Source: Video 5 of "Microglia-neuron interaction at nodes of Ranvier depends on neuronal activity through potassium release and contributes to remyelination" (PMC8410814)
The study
The authors image microglia, the resident immune cells of the brain, beside myelinated axons in mouse tissue, and test how microglial processes behave at nodes of Ranvier (short unmyelinated gaps) and at internodes (the myelinated stretches between them).

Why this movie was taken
It is the internode example in a comparison of contact sites along Purkinje cell axons. It shows an untreated, myelinated cerebellar slice culture from a CX3CR1-GFP/+ mouse (about 10-11 days in vitro). Green is GFP in microglia. Red is β1Nav-mCherry, expressed in neurons from a lentivirus; it clusters at nodes and is faint along axons. The dashed line is the axon. The field was chosen because a process tip touches an internode at the start; the arrowhead marks that position (filled, contact; empty, no contact). Single panel, spinning-disk confocal, 10 µm z-stacks every 30 s for 10 min (21 frames). Scale bar 5 µm.

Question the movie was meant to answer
How does a microglial process tip that starts in contact with an internode behave over the next minutes?

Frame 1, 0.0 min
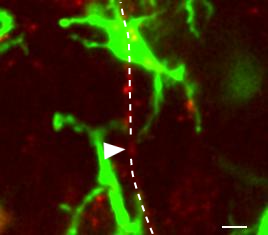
Microglia in this cerebellar slice survey their surroundings by extending and retracting actin-driven processes, and Purkinje axons are among the structures they touch. Along such an axon, sodium channels cluster at the nodes, where action potentials are regenerated. At internodes, compact myelin covers the axon, so a microglial tip there would mostly meet the oligodendrocyte's membrane rather than the axon itself; in healthy rat white matter, microglial processes contact both nodes and internodal myelin (PMC6551421). Potassium efflux and other activity signals are expected to be more accessible at nodes. The movie therefore asks whether a tip already at an internode stays or moves on.

At the start, one microglia has its cell body across the traced axon in projection, and a stout process of a second runs beside it. Both carry thinner branches, some with swollen ends, a shape consistent with surveying cells. The nearest GFP tip to the marked internode is a thin branch descending from the upper cell, which ends about 2 µm from the mark and 1-1.5 µm beside the axon. The lower process sends a faint side branch that meets the axon about 5 µm above the mark, and a spur that lies along it about 10 µm below. The filled arrowhead scores contact here, so the descending tip is the best candidate, though overlap in a 10 µm stack does not prove membrane apposition. β1Nav-mCherry is only faint at the mark, without a bright cluster, as expected for an internode.

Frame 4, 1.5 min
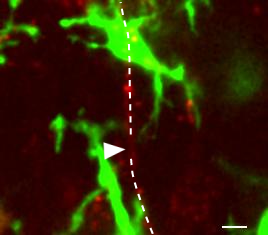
The microglia keep remodelling their fine processes while cell bodies and thick trunks stay put, so this is surveillance rather than migration. The swollen tip of the lower process, away from the axon, sends out a new finger that lengthens by roughly 4 µm over the interval. In the neighbouring cell one branch pushes out a bulbous end while the branch beside it withdraws. Such opposite behaviour within one cell suggests local control of growth, probably by actin assembly at some tips and disassembly at others.

Near the marked internode the changes are smaller. The upper cell's descending branch still ends beside the axon, but its tip now looks forked and a short twig has appeared higher up. The lower cell's side branch is faint and seems to stop slightly short of the axon, though dim signal or a shift in depth could mimic this. The arrowhead remains filled, so the authors still score contact, and there is no clear departure yet.

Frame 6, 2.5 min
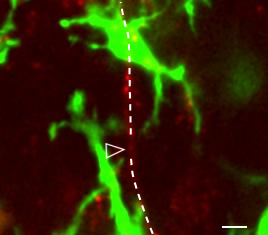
The internodal contact has ended: the arrowhead is still filled at 1.5 min and already empty at 2.0 min, so by the authors' scoring the tip left between those times. The visible retreat is small. The upper cell's descending branch loses its faint forked end and draws back by roughly 1-2 µm, taking its nearest point from about 2 µm to more than 3 µm from the mark just as contact is scored lost. The lower cell's side branch still reaches faintly toward the axon at 2.0 min, when the arrowhead is already empty, and only then rounds into a dim knob short of it. The timing therefore favours the upper cell's tip as the one that let go. Because the parent process stays in place, this looks like local withdrawal of a fine tip, probably by actin disassembly with weak adhesion at the myelin surface.

The lower cell keeps exploring. It quickly builds a bulbous new end away from the axon, its recent finger shortens, and a short spike grows from the trunk toward the axon just below the mark without reaching it. The neighbouring cell's bulbous end, extended earlier, has already withdrawn. Such rapid turnover suggests the detachment is ordinary surveillance, though it does not exclude active repulsion.

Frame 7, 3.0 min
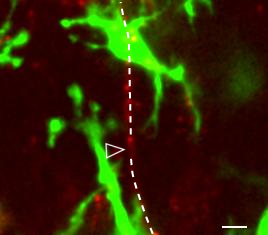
The microglia leave the internode uncontacted and put their growth elsewhere. The arrowhead stays empty, and no GFP-labelled tip reaches the axon at the mark. The short spike below it shrinks slightly, and the lower cell's side knob keeps its brightness while the faint extension beyond it, toward the axon, fades.

Away from the axon, the lower cell's bulbous end advances by about 2 µm on a thinning neck, a faint spike beside it becomes a knobbed process, and its outermost branch swells while its connection to the trunk dims, perhaps by thinning or a shift in depth. The neighbouring cell pushes out two bulbous ends, one by about 2-3 µm, reversing its recent withdrawal. Advances at several micrometres per minute fit local actin assembly with cytoplasm filling the tips, though actin is not labelled here.

The upper cell's descending branch again shows a fine fork, but its inner prong has withdrawn further, to about 4 µm from the mark, and its outer prong hangs about 5 µm to the side of the axon. The withdrawal seen as contact was lost is therefore continuing rather than a brief dimming.

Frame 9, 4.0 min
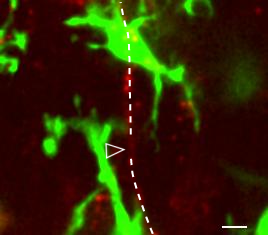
The marked internode stays uncontacted, but the lower microglia turns some of its growth back toward the axon. Its dim side knob gives way to a faint extension that reaches the axon, or nearly so, about 5 µm above the mark, while a stout stub appears on the trunk beside it in the last 30 s. The arrowhead stays empty even so, which argues against this side branch as the source of the contact scored at the mark. The spike below the mark disappears, and low on the trunk the spur that has lain along the axon about 10 µm below the mark fades and shortens in the last 30 s, so axon-directed processes are both made and lost within minutes.

Away from the axon, the bulbous end that had just advanced shrinks and draws back by about 2 µm, and its knobbed neighbour collapses. The outermost branch forks and its small lower tip swells into a bulb, probably as cytoplasm redistributes between tips; its link to the trunk is visible again, so it had not detached.

The upper cell's descending branch sends a faint filament about 2 µm further down from its outer prong. It reaches the level of the mark but stays roughly 5 µm to the side of the axon, while the inner prong remains withdrawn.

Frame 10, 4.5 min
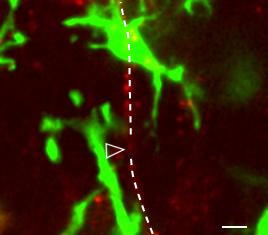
The marked internode remains uncontacted, and the lower microglia's strongest growth runs alongside the axon rather than onto it. The stub that appeared on its trunk has become a bright tip about 4 µm further up, with a narrow, dim base. Advance at this speed fits rapid local actin assembly, with cytoplasm moving into the tip. The faint side extension above the mark dims without clearly gaining ground, so any contact there is still uncertain.

Away from the axon, a dim end of the same cell brightens and swells while its stalk fades from view. The process probably refilled or moved back into the imaged depth, so its earlier shrinkage need not have been a lasting withdrawal. The lower bulb elongates away from its branch on a thinning link, while the paired ends above it become more compact. In the neighbouring cell, bulbous ends shrink. With trunks and cell bodies stationary, surveillance continues nearby without returning to the marked site.

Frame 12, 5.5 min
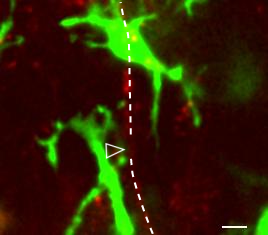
The lower microglia sends new probes back toward the marked internode and comes close, though the authors score no contact. A dim GFP patch appears between the trunk and the mark at 5.0 min. By 5.5 min a small bright bulb stands about 1.5-2 µm below the mark, near the site of the earlier lost spike, with dimmer signal beside the mark itself; both stop roughly 1-2 µm short of the axon. The bulb's stalk is barely visible, so it is probably a thin filopodium-like process with a swollen tip, and the dimmer patch may be a second tip deeper in the stack. The faint side extension above the mark has gone, while another small tip appears beside the axon about 9-10 µm above it.

The fast-growing tip of this cell stops advancing, curls into a ring and thins, perhaps by bending or by forming a cup around something unlabelled. Away from the axon, the isolated bulb fades out, and the outermost bulb rejoins its branch, then narrows and forks. The last of the spur low on the trunk withdraws from the axon, as do ends of the neighbouring cell. Probing near the axon is therefore still frequent but brief.

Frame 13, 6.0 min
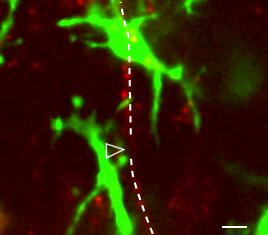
The lower microglia now collapses several of its recent extensions while a fine process reaches the axon away from the marked internode. The small tip seen 9-10 µm above the mark has lengthened by roughly 2 µm into a short rod that overlaps the axon in projection. Whether it touches the axon, and which cell it belongs to, is unclear because no stalk is visible. In the same 30 s a bright β1Nav-mCherry spot, stationary on the axon since the start, shifts almost 2 µm along it toward the rod. A spot that moves is more likely mobile cargo or an unanchored cluster than a mature node, and its timing with the rod's arrival may be chance. At the mark the arrowhead stays empty; the bulb just below and the dimmer signal beside the mark hold their positions short of the axon, so this probe has at least outlasted one interval.

The curled tip is largely gone, which makes a stable engulfing cup less likely. Away from the axon, the outermost forked branch shrinks by about 7 µm in 30 s to a bright bulb with a faint tail, and a bulb reappears above the trunk's end where one had faded, so that loss was probably a shift in depth or brief emptying. The fast shrinkage suggests actin disassembly or contraction, with cytoplasm probably pooling in the remaining bulb, though movement in depth could contribute.

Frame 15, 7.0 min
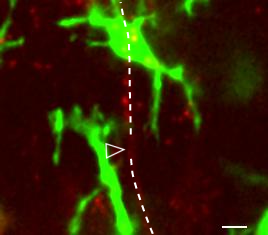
The lower microglia gives up the two axon-directed probes it had just made, and the marked internode stays uncontacted. The process about 10 µm above the mark belongs to this cell: at 6.5 min it is a continuous thin extension, roughly 6-7 µm long, running from a swelling beside the trunk to the β1Nav-mCherry spot at the axon. The spot has moved a further 1.5 µm or so, about 3 µm in all, and now coincides with the tip. By 7.0 min the thin part has gone and only the swelling remains, so any contact there was also brief, while the spot stays where it stopped. Its earlier movement argues against an anchored node; in neurons generally, sodium channels are carried along axons by kinesin-1 through ankyrin-G (PMC4735253). The bulb below the mark and the dim signal beside it fade, leaving a small stub on the trunk, as the faint side extension reaches the axon again about 5 µm above the mark.

Away from the axon, the outermost bulb lengthens and its tail extends about 3-4 µm in the last 30 s into a knobbed process. Short fingers from the trunk's end become visible, then shorten or dim. Growth and loss at nearby tips probably reflect local actin turnover, though movement in depth could explain some fading.

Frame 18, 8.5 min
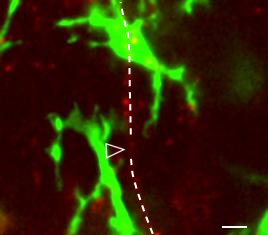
The lower microglia probes toward the axon again from the same short stretch of trunk, but the marked internode stays uncontacted. The stub below the mark is almost gone at 7.5 min, regrows by 8.0 min as a small knobbed spike ending roughly 1-2 µm short of the axon, then dims. Repeated probes here suggest a locally favoured site of outgrowth, perhaps from residual actin regulators at the membrane, without lasting adhesion. The faint side extension about 5 µm above the mark also comes and goes: it is still near the axon at 7.5 min, absent at 8.0 min and back by 8.5 min.

Away from the axon, the outermost branch shifts its bulk outward: its distal knob swells within 30 s as the upper part shrinks and their link thins. A tail then grows from the knob, carrying the tip about 5 µm further in total, and the link refills. This order fits cytoplasm moving into the end before a thin extension grows. The upper part sends a finger sideways that swells, then retracts by 8.5 min.

In the upper cell, the outer branch holds, then shortens by about 3 µm in the last 30 s, while the descending branch keeps a small hooked tip, still about 2-3 µm beside the axon.

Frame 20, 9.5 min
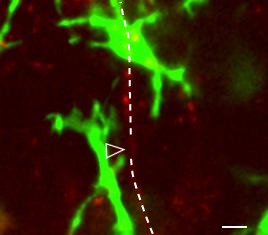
The lower microglia renews its probing toward the axon yet still does not re-contact the marked internode. The spike just below the mark stays dim until 9.0 min, then thickens into a stout knob that ends roughly 1-2 µm short. This repeated outgrowth supports a locally favoured site on the trunk. At the trunk's top, a finger swells and lengthens by 9.0 min, then thins to a small bulb. A fine filament with a swollen end appears above it, about 2-3 µm beside the axon, and probably belongs to this cell.

Away from the axon, the outermost branch loses its tail and then its lower knob, about 10 µm within a minute, so its earlier outward shift of cytoplasm did not stabilise it.

The upper cell retracts its descending branch by 3-4 µm to a blunt end and shortens its outer branch, leaving a β1Nav-mCherry spot behind. On its other side, a thin extension fills into a thick process, so growth and withdrawal still coexist within one cell.

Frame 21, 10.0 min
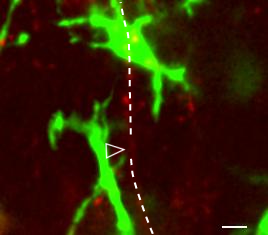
The marked internode ends the movie uncontacted: the initial contact was scored lost from 2.0 min, and the arrowhead never refilled. The lower microglia's spike just below the mark thins and dims within 30 s without crossing the last 1-2 µm, so even its repeated probing there does not stabilise. A very faint side extension again comes near the axon about 5 µm above the mark, where one has come and gone several times, but membrane contact is unclear.

The filament above the trunk now joins one of its fingers, confirming that it belongs to this cell. Its swollen end has gone while its base is thicker, probably as cytoplasm drained back during retraction. The outermost bulb loses its sideways finger and grows a downward one about 3 µm long, while the neighbouring cell's thin process gathers into a bulb.

Surveillance thus remains active, which makes general loss of motility an unlikely reason for leaving. Weak adhesion or retention signals at myelin would fit, but one site cannot distinguish these from chance turnover or repulsion; the nodal movies are the needed comparison.

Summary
Microglia survey tissue by remodelling fine processes while their cell bodies and main trunks stay in place; in hippocampal slices this surveillance depends on the actin-branching Arp2/3 complex (PMC12993954), though actin is not labelled here. Contact at the marked internode was scored from 0 to 1.5 min and lost from 2.0 min. The upper cell's descending tip probably made it: it lay about 2 µm from the mark while contact was scored, 3.3 µm away at 2.0 min and more than 4 µm away by 3.0 min. Meanwhile, tips elsewhere grew and withdrew by several micrometres within 30-60 s, often in opposite directions within one cell.

The lower cell repeatedly approached the axon. Spikes or bulbs just below the mark at 2.5-3.5, 5.5-6.5, 8.0-8.5 and 9.0-10 min stopped short, with dim signal beside the mark at 5.0-6.5 min. A faint side extension reached or neared the axon about 5 µm above the mark at the start and again at 4.0-4.5, 7.0-7.5, 8.5 and 10 min. A spur lay along the axon about 10 µm below the mark until 3.5 min, then withdrew. A fine process met a β1Nav-mCherry spot, in projection, about 10 µm above the mark at 6.5 min and had gone by 7.0 min. At 10 min surveillance was still active.

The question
The tip leaves the internode early and is not scored as returning. The arrowhead is filled in the first 4 of 21 frames and empty in all the rest. The movie therefore answers clearly that contact here was brief by the authors' scoring. It answers only partly how the tip left: its signal is faint, and a 10 µm stack cannot establish membrane contact. In the study's node example, the arrowhead is also filled for the first four frames and then empties, but it refills later, for 10 of 21 frames in all. In this pair the difference is renewed contact, not the length of the first one. One site of each kind cannot establish a general difference, nor separate weak adhesion from chance turnover or repulsion.

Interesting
The lower cell returns to two places, a short stretch of trunk just below the mark and a side branch about 5 µm above it. This could reflect residual actin regulators or a local attractant. I am confident of the recurrence, but less so that it exceeds chance. Mapping outgrowth sites over longer recordings with an actin reporter would test it.

The β1Nav-mCherry spot on the axon stays put until 5.5 min, moves about 3 µm by 6.5 min as the microglial process arrives, then stops. The nodal spot in the node example keeps essentially the same position. The moving spot is probably transported cargo or an unanchored cluster rather than a node; a role for the microglial tip is a guess. Faster imaging with an ankyrin-G marker, over many such encounters, would test both.

Tips often swell before they extend or as they retract; the outermost knob filled at 7.5 min and grew a tail at 8.0-8.5 min. Cytoplasm may be pumped between tips, perhaps by contraction. Confidence is moderate, because movement in depth alters brightness. Volumetric imaging of cytosol and membrane, with myosin inhibition, would test it.

Signal in the β1Nav-mCherry channel stays at nearly fixed spots over the upper cell body from 0 to 10 min. These could be lysosomes holding engulfed neuronal material, autofluorescent granules, or axonal signal at another depth. Thin optical sections, a lysosomal marker and slices without the lentivirus would distinguish these.

